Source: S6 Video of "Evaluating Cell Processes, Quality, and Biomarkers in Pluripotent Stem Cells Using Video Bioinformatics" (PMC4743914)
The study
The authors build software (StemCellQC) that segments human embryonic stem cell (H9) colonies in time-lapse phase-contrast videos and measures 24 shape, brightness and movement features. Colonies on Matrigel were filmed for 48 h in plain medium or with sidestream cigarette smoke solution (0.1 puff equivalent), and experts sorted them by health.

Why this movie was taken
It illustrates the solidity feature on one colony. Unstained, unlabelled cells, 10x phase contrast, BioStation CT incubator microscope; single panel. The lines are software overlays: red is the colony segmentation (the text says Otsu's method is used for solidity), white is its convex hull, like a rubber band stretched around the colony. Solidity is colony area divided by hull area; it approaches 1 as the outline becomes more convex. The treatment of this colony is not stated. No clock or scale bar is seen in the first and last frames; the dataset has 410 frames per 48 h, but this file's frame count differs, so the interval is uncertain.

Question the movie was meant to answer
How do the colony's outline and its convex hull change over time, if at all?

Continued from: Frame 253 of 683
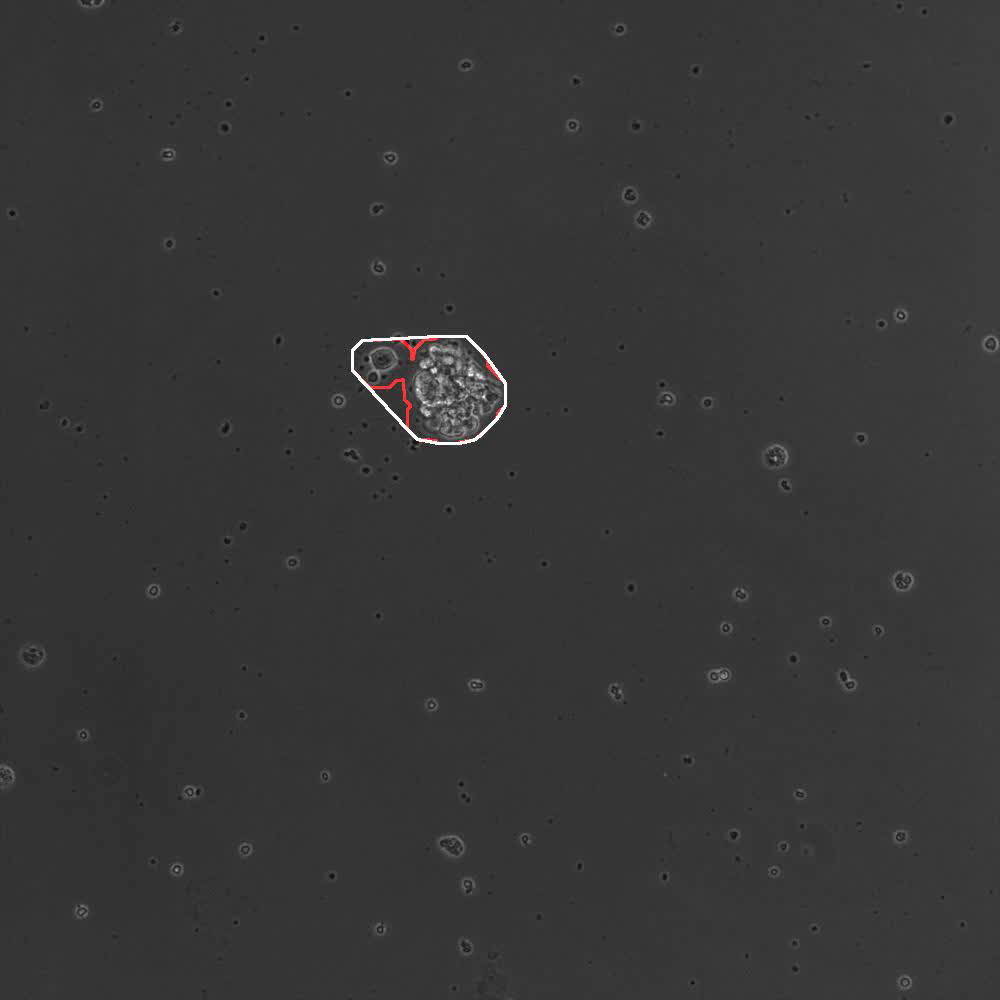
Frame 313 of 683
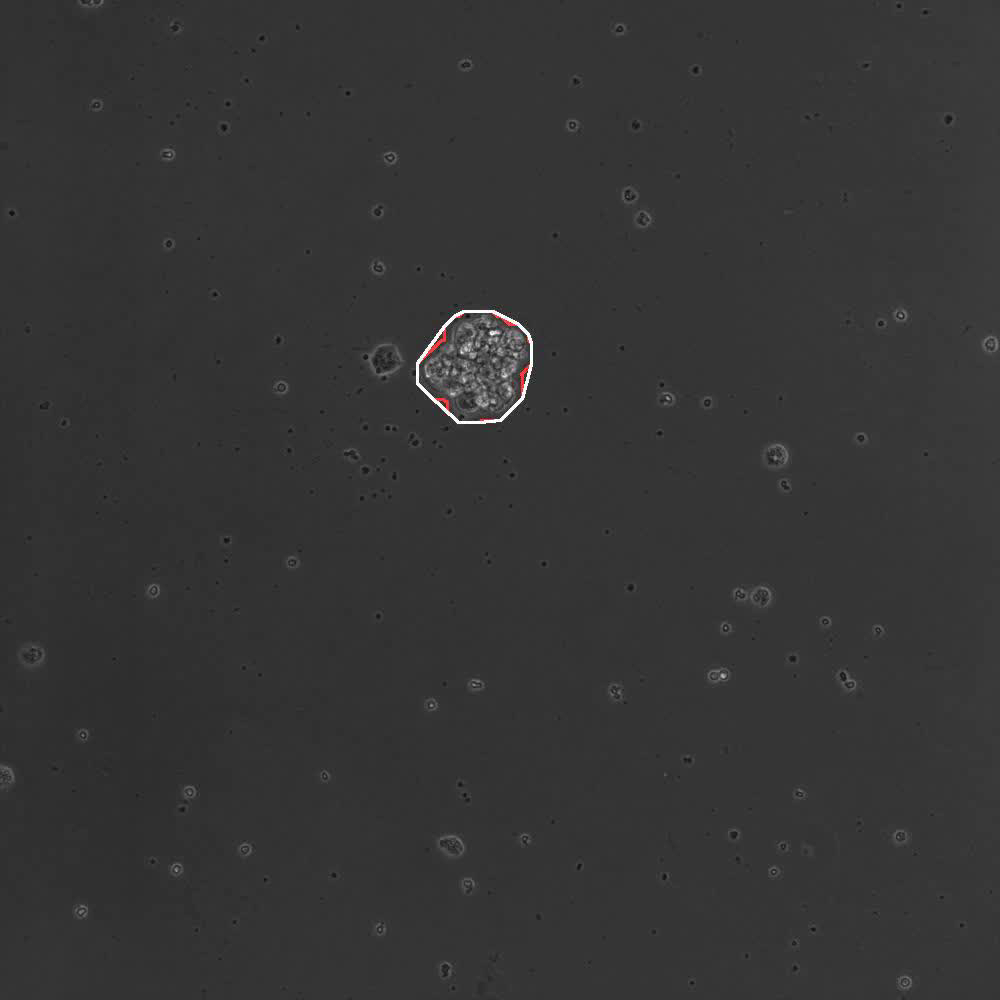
The cell group that lagged earlier has separated from the sheet, and the colony crawls on without it. The bridge is gone early on and the large rounded cell sits outside the outline. Solidity then rebounds mainly because the segmentation no longer counts that cell, not because the colony pulled it back in.

The separated cell becomes darker and angular, which fits a living cell flattening on Matrigel better than mitotic rounding. It then almost stops changing: its place and granule pattern stay nearly the same through the later part of the interval while the colony churns beside it. It may be firmly spread and quiet, or it may be failing; phase contrast cannot separate these. The largest small body beside it disappears from view, while a dark speck stays.

The colony broadens toward the stray cell until their margins touch or nearly so, and for a moment the outline takes in both, giving the deepest solidity drop so far (about 0.85). It then draws back, leaving a clear gap, so any contact did not make a lasting junction.

The colony ends about a third of its width away, and its footprint gain is largely temporary. On the way it throws out one long, bent process that is gone almost at once. Round, rimmed domains appear at different places inside, favouring blebs, rearranging rounded cells or short-lived cavities over one stable lumen. Shallow notches return between marginal lobes, but the sheet stays compact.

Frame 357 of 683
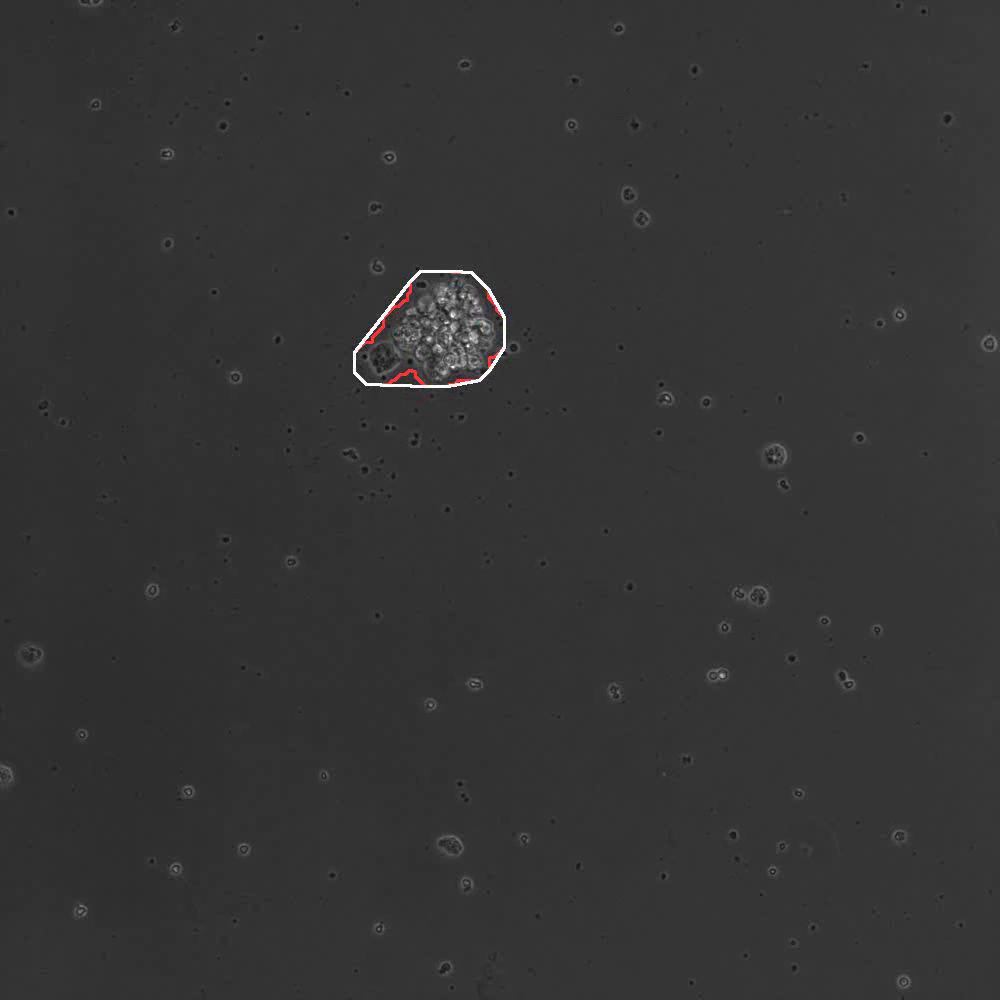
The colony regains contact with the stray cell and keeps it at its margin while moving around it. The sheet first broadens toward the cell, making a narrow neck with deep bays on either side, so solidity falls sharply, to about 0.85. The colony then draws closer, its far edge withdraws and uncovers a small dark body, and the neck widens into a broad contact.

The stray cell barely moves and its granules keep nearly the same pattern, so the larger group comes to it and all the visible effort is the colony's. A cell still gripping the Matrigel would behave this way, but so would a dead cell stuck to it. E-cadherin contacts may have re-formed, but overlap or simple pressing together could look similar.

During the first half, the outline drops the cell and takes it back from one moment to the next, so those solidity peaks reflect segmentation more than detachment. The bays then reopen and partly fill, and solidity ends moderately high. The larger outlined footprint partly reflects the added cell, not growth.

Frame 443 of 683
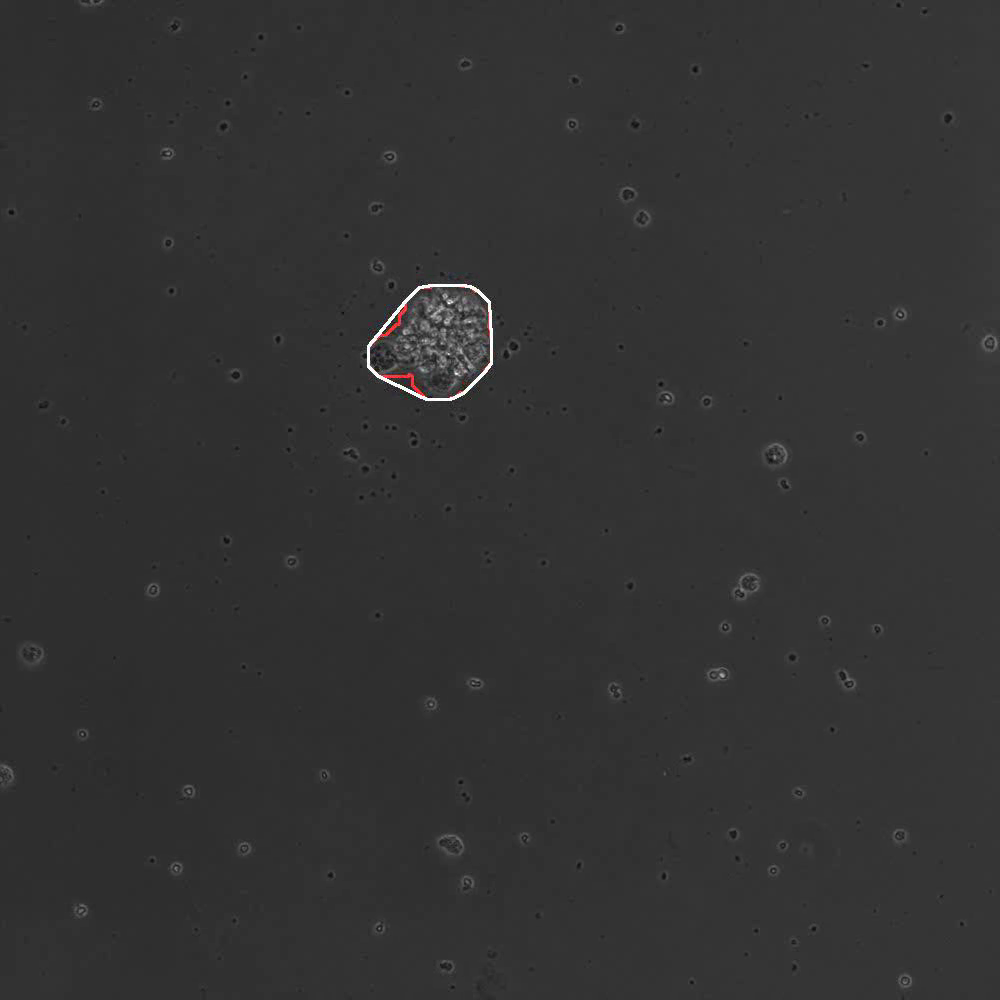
The colony stops moving. At first its cells still churn, as they have throughout, and the main mass settles slightly beside the stray cell while a second dark, granular, rounded domain becomes clear at its margin. Around frames 385 to 405 the churning dies away. The bright, rounded bodies then keep the same neighbours, and the interior that used to be rearranged within a few frames stays recognisable, with only a slow drift of a few percent of the colony's width. Crawling and spreading stop too.

Active rearrangement needs working actomyosin, adhesion turnover and energy supply, so their failure, and probably the death of much of the colony, is the leading reading. A tightly contracted but living, arrested mass is possible, and no viability marker is present. The interior also becomes duller and more even, which fits lost contrast in failing cells but could include a focus change.

The stray cell stays against the colony, rounder than before, with its granules almost fixed. Late contact is therefore not tested by any pulling and says little about renewed E-cadherin junctions. The outline keeps jumping because the segmentation includes the stray cell in some frames and cuts it off in others; the resulting swings in solidity and outlined footprint are not contraction or spreading. No division or shedding is identifiable.

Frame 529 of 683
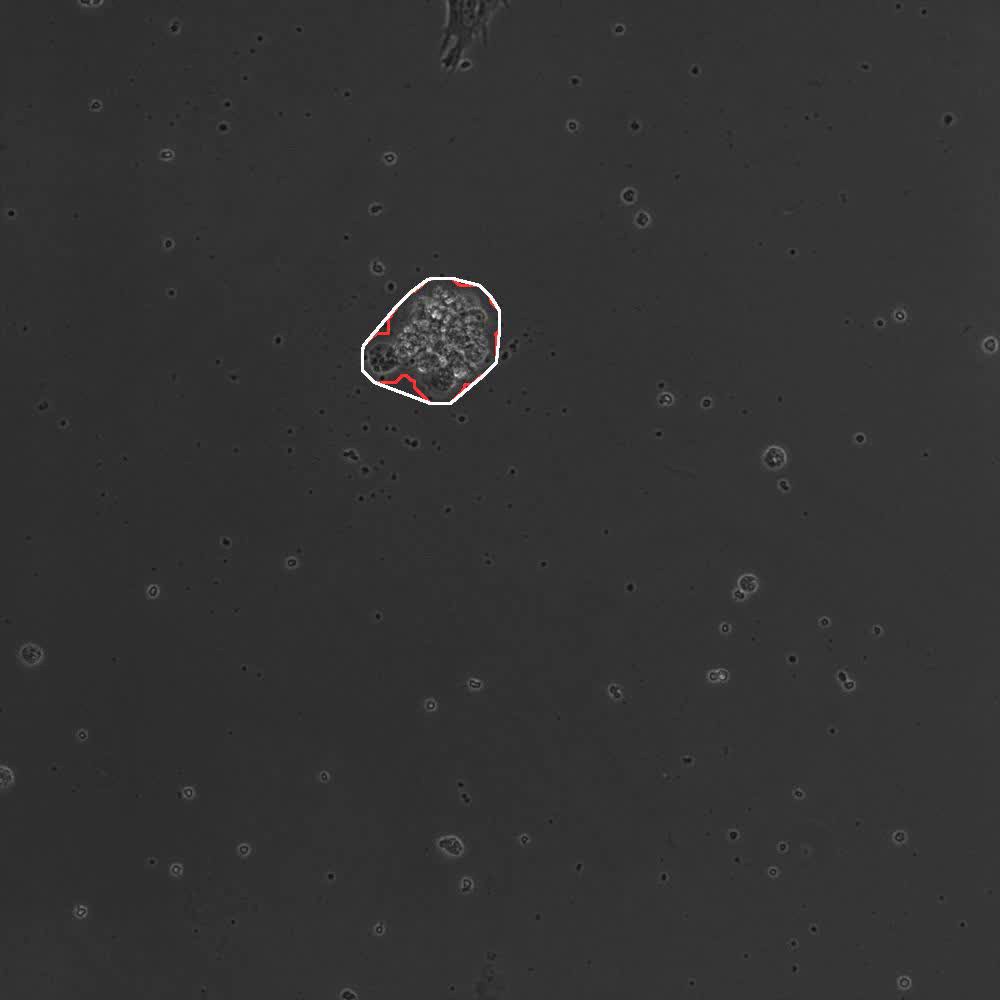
The colony stays still while living cells arrive nearby. Its bright, rounded bodies keep their places and neighbours, its margins do not advance, and the stray cell and the second dark, granular domain keep the same position and nearly the same grain. The apparent spreading, and an outlined footprint that ends roughly a sixth larger, come from the software outline moving in and out around the faint margin and the stray cell. Solidity therefore jitters between about 0.91 and 0.97 without any matching movement of cells.

A separate group of cells enters the field quickly and late, pushing out and withdrawing several pointed processes from frame to frame and reaching a small rounded body lying in its path. These are probably exploratory protrusions on Matrigel, perhaps from the edge of another colony. Their vigour in the same dish and frames shows that the stillness of the first colony is not a paused recording or a general failure of the incubator.

That strengthens the reading that the colony's own cells have stopped working and are probably dead or dying, although nothing here labels viability. A wide gap still separates the two groups, and no division is identifiable.

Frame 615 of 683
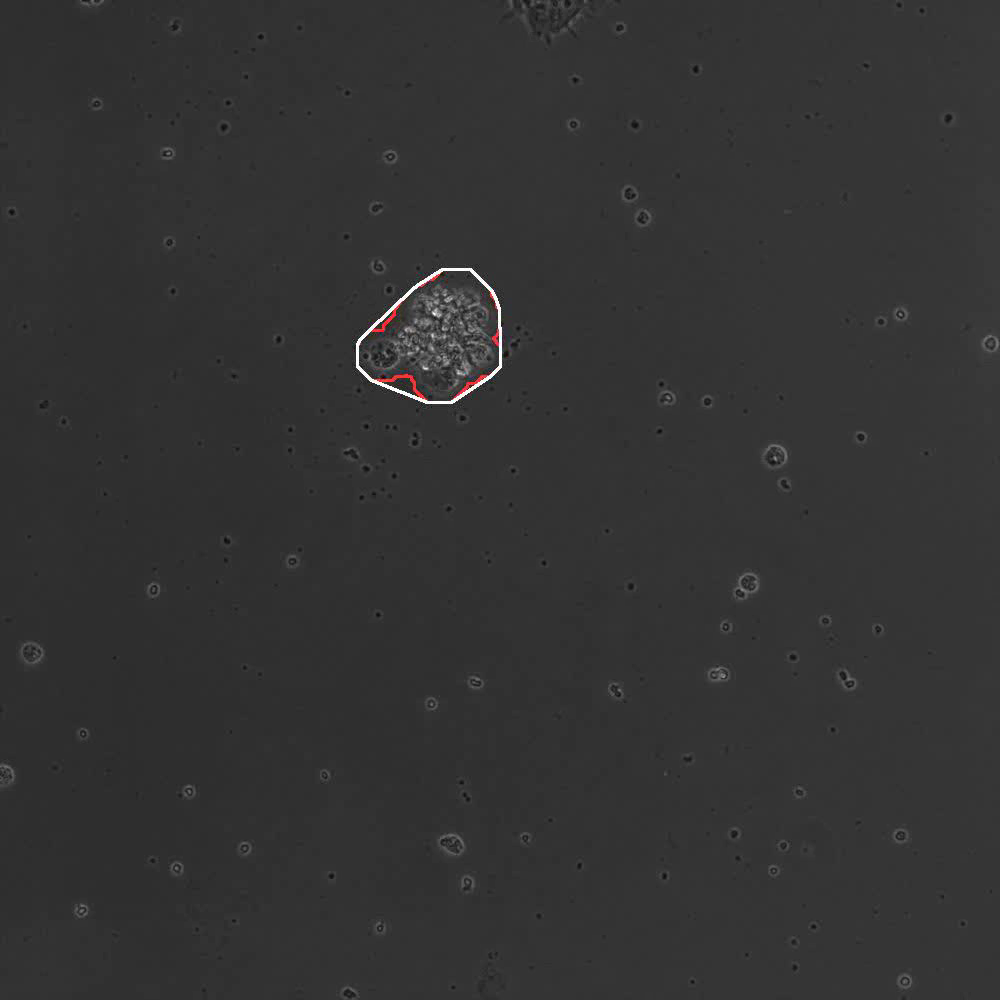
The colony remains motionless, and the contrast with its neighbour is now stark. The same bright bodies sit in the same arrangement from start to end, and the stray cell stays where it was, its granules only slowly losing contrast. The outline briefly cuts the cell off and then includes it again, which looks like a contraction and a solidity peak, but the cell itself is not drawn in. The outline later reaches outward on the flank facing the newcomer without any new sheet of cells appearing there, so no lamella can be claimed.

This persistence fits cells that have died in place and stay stuck to one another and to the Matrigel, better than a colony holding its ground. A dormant but living mass cannot be excluded without a viability marker.

The neighbouring group is plainly alive. It advances over the small rounded body in its path, which then moves inward with it and is no longer left on the matrix, probably carried on or under the cells, or engulfed. It next shifts sideways, narrows into a long pointed process between curved, taut edges, and withdraws it to short spikes. It makes no contact with the still colony, and nothing shows attraction between them.

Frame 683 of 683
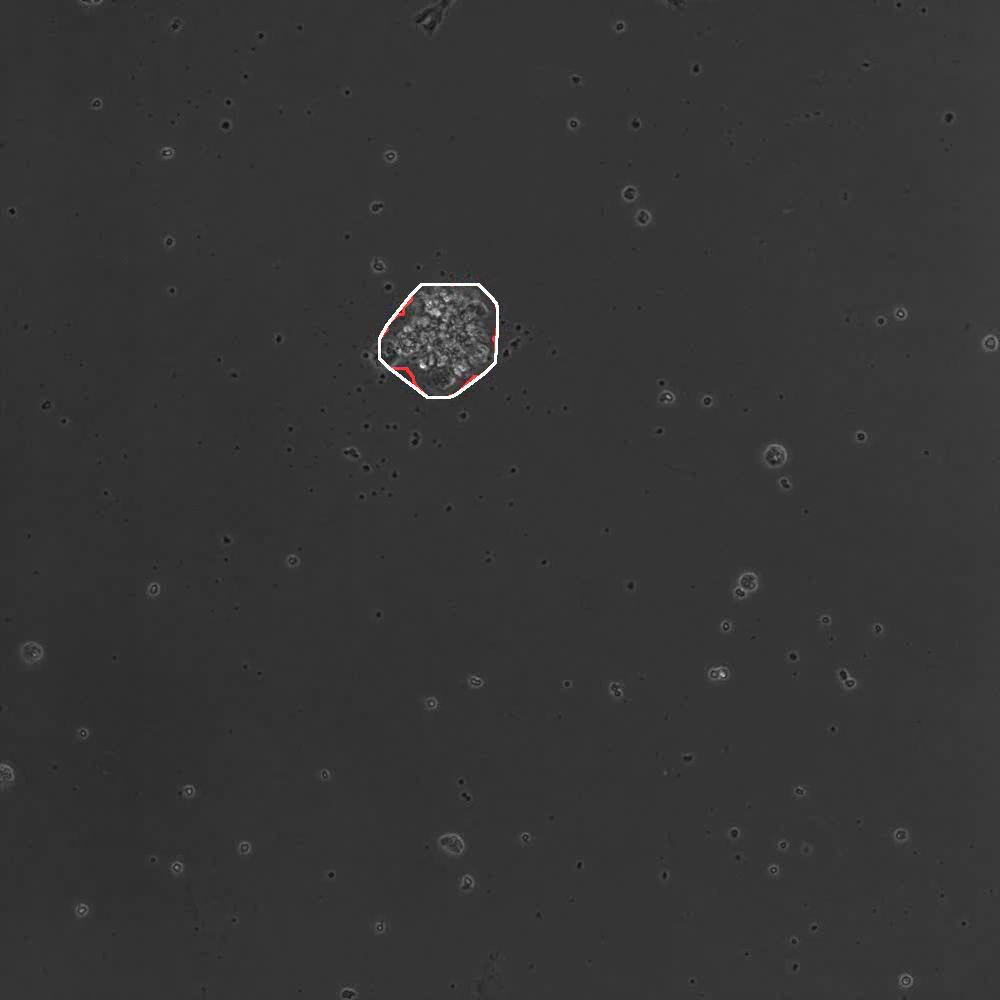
The colony ends as a still, heaped mass. A small jump affects the scene early on, background included, after which the bright bodies again hold their places. The stray cell is not drawn in: its granular patch stays beside the main mass, slightly fainter, while the outline increasingly cuts through it. That trimming gives most of the roughly one-fifth fall in outlined footprint and the rise in solidity to about 0.96. The small dark bodies just outside the outline were already beside the cell.

With no protrusion, crawling or internal rearrangement since the arrest, the simplest reading is that these cells have died in place and remain held together as a cohesive residue. This stays an inference, since nothing reports membrane integrity or caspase activity. In other hESC cultures, nonmotile cells did not found colonies [PMC4110749], although that concerns freshly plated single cells. No division is identifiable.

The living neighbour largely leaves the field, and only pointed processes at two places remain, still changing shape to the end.

Across the movie, solidity first tracks real cycles of protrusion, anchoring and contraction. Its sharpest drops come when the outline joins the stray cell to the colony, and after the arrest its fluctuations are mainly segmentation.

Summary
This hESC colony first behaves as a cohesive contractile sheet, then rounds up, and finally stops moving altogether. Edge cells protrude and grip Matrigel while tension shared across cell contacts pulls the sheet back. E-cadherin, integrins and actomyosin are the known players, but none is labelled. Times are frame numbers, since the interval is uncertain.

From frames 1 to 129 the colony spreads and contracts between anchored corners, with tails at its tips. Around 129–151 its grip fails at both ends and it rounds up and brightens. From 151 to 219 it re-spreads, then crawls as a compact unit. Near 253 one cell lags on a thin bridge and soon separates. It nearly stops changing from about 289. By 357 the still-moving colony has come up against it.

Around 385–405 the colony's internal churning and crawling cease. The same bright bodies then keep their places to frame 683, while a neighbouring group of cells in the same field extends, withdraws and migrates from about 490. The arrest is therefore neither a paused recording nor a general culture failure. Death of the colony is likely but unproven. No division was identifiable.

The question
Largely answered. While the colony is active, its outline changes from elongated and angular (frame 1) to a strip (117), a rounded mass (151), a mass with a lagging lobe (253) and a compact sheet touching the stray cell (357). The hull follows in size, direction and position. Measured from the drawn lines, solidity is about 0.92 at the start, dips to 0.88 when bays flank protrusions (47, 117), rises to 0.96–0.99 while the colony is rounded (about 133–219), and falls to 0.90 at 253 and 0.85 when the outline bridges to the stray cell (297–299, 319–321). From about 405 the real shape hardly changes. Solidity still jitters between about 0.90 and 0.97 because the software includes or trims the stray cell and faint margin.

The limits are that these values are read from overlays, thin tails are omitted, and treatment and expert health class are not stated. High final solidity should not be read as health.

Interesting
1. The colony arrests. Over ten frames its interior normally became unrecognisable; after 405 it stays nearly the same. The paper's healthy (S3) and unhealthy (S5) colonies keep rearranging to the end, and the healthy one re-spreads after a similar rounding. I am confident of the arrest, less sure of death. Test with propidium iodide and a caspase reporter during filming, and with ROCK inhibition and smoke exposure against controls.

2. One cell leaves, quietens first and is met again. The sequence is clear, but the colony came to a nearly fixed cell, so true re-adhesion is unproven, and the cell may already have been dying. Test with an E-cadherin reporter plus a viability dye.

3. The living neighbour picks up debris. Around 545–567 it covers a small rounded body, which moves inward with it. This could be engulfment or simple carriage. My confidence in the removal is high, in the mechanism low. Test with membrane-labelled neighbours and pH-sensitive labelling of debris.

